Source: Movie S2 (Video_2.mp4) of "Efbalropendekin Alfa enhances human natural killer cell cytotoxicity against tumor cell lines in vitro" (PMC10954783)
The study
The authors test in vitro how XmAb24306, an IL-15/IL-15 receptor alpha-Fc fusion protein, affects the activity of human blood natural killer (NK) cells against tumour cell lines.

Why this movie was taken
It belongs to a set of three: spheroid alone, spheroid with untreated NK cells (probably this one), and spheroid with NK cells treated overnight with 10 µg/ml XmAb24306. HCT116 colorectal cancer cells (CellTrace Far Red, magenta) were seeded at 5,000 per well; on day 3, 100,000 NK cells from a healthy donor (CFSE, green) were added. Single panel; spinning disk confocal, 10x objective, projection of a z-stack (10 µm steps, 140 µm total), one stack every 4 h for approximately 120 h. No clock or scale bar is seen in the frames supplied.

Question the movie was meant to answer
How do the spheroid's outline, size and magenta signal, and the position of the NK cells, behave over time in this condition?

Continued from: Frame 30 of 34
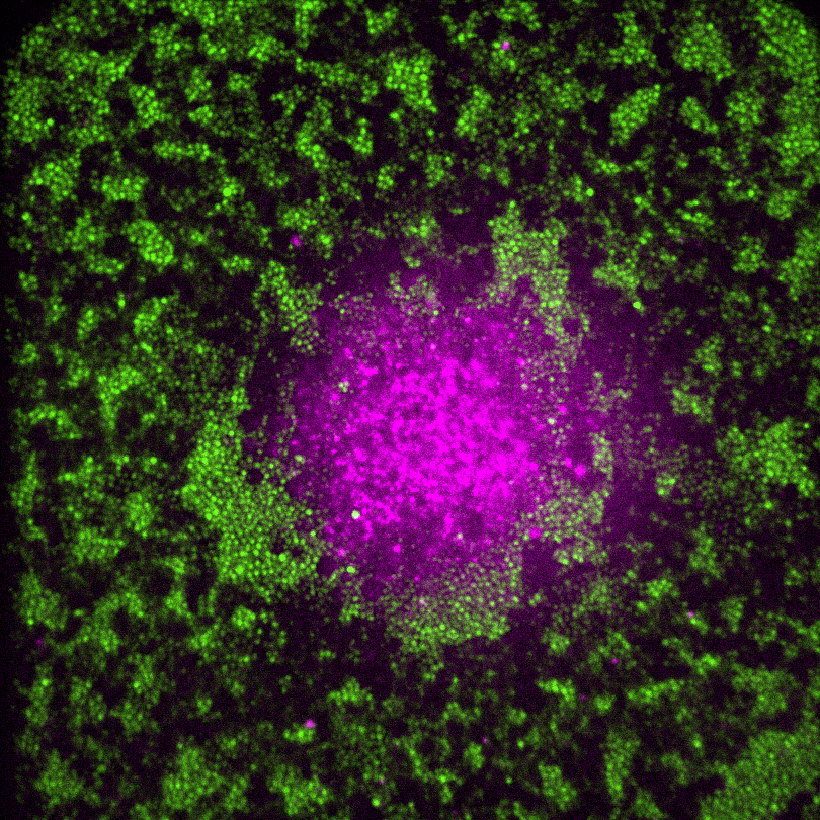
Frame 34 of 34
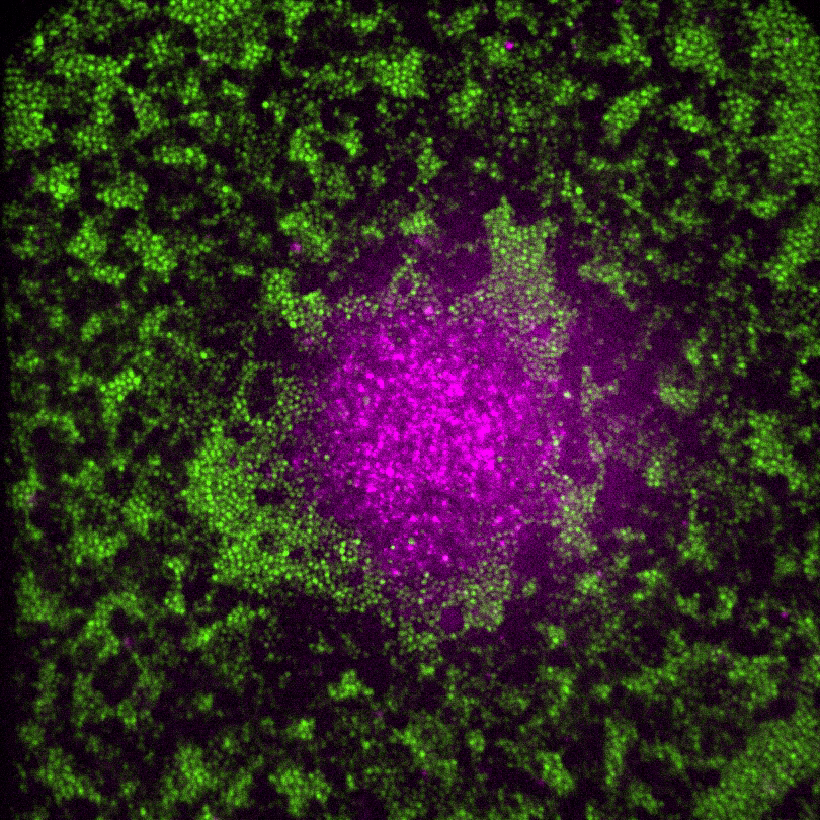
The NK cells end by rejoining one another along the lower tumour margin rather than entering in mass. Over about 16 hours, the left sheet extends beneath the tumour and meets the lower patch roughly halfway through, then both loosen. Scattered NK cells also spread back onto the left skirt. Weak, reversible adhesion still explains this best.

As the lower patch thins, a tumour skirt with discrete labelled cells shows beneath it. A rounded, weakly labelled body, several NK cells wide, appears to move from the patch's inner edge into its middle and displace the NK cells. Its size suggests a small tumour bud or blister more than the single cells I proposed for such gaps.

The core becomes dimmer and finer-grained, perhaps through dye dilution, reorganisation, bleaching or some death. A body carrying both labels near its lower left edge is lost within about eight hours; an NK-tumour conjugate is possible, but so is overlap. The tumour persists without collapse, consistent with weak NK control, though limited killing cannot be excluded.

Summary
NK cells must reach tumour cells, form synapses and release perforin and granzymes; the tumour resists through tight cohesion and continued division. Counting 4 h per frame, the movie spans 132 h, slightly beyond the stated 120 h. Within 12 h, the NK carpet had sorted into islands separated by gaps, probably through crawling and reversible adhesion, with drift possible. A peripheral collar then formed, loosened on the left by 36 h, rebuilt there by 56 h and thickened until about 76 h. It broke up on the right by 116 h and joined along the lower margin before loosening by 132 h. The tumour core stayed sparsely covered. The labelled outline narrowed steadily until about 84 h, by roughly a quarter in diameter, then held until a slight late decline. Label concentrated centrally from about 56 to 88 h, then became granular and dimmer. From about 72 to 96 h the dim skirt retreated on the left but not the right. Peripheral clumps and labelled bodies vanished, some only after many hours among NK cells, but no lysis was demonstrated.

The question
The movie answers this largely, with its companions. The spheroid persists without fragmenting (frames 1, 4, 10, 20 and 34). At one fixed brightness contour its labelled area falls by about 44%, and in the spheroid-alone movie by about 43%, with the same central concentration and growing granularity. Narrowing and dye redistribution therefore need no NK killing; division, bleaching, compaction and death could all contribute. NK cells remain mainly peripheral, in shifting patches, with no visible mass infiltration, although the projection hides depth; countable NK cells fall by about a tenth, so no expansion is visible. In the third movie, presumably with XmAb24306-treated NK cells, they cover the spheroid by about 56 to 68 h and its labelled area is down by about 90% at 72 h and nearly gone by 84 h. This contrast makes the untreated condition very likely here and fits weak NK control, in line with IL-15 raising NK entry into colorectal spheroids in other work (PMC6417026). These are single wells, this spheroid starts smaller than the other two, display scaling may differ, and there is no death marker, so limited killing is not excluded.

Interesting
1. NK islands far from the tumour hold their pattern from 76 to 132 h in three of the four distant areas measured, whereas tumour-side patches remodel; over the full 36 to 132 h the difference is weaker. Distant NK cells may be quiescent, poorly viable or simply confined; tumour contact or tumour movement may drive remodelling. Confidence is moderate for the pattern, low for the cause. Image every few minutes with a viability dye and a tumour-free control.

2. An NK patch keeps its place at the upper right shoulder from about 12 h to the end, loosening at about 64 h and refilling, while other parts of the collar dissolve. Local ligands or a favourable surface shape could hold it. Confidence is moderate for persistence, low for cell identity. Block LFA-1, stain for ICAM-1, and photoconvert the patch to measure exchange.

3. Large intense tumour bodies give way to a finely granular core. The spheroid alone also becomes more granular, though it keeps many large discrete labelled cells at its rim, so NK cells are not needed for the graininess but might help remove rim cells. Different starting size and NK cover could also explain that contrast. Confidence is high for the texture change, low for any NK effect. Combine caspase-3/7 reporting, EdU and sections, with size-matched spheroids.

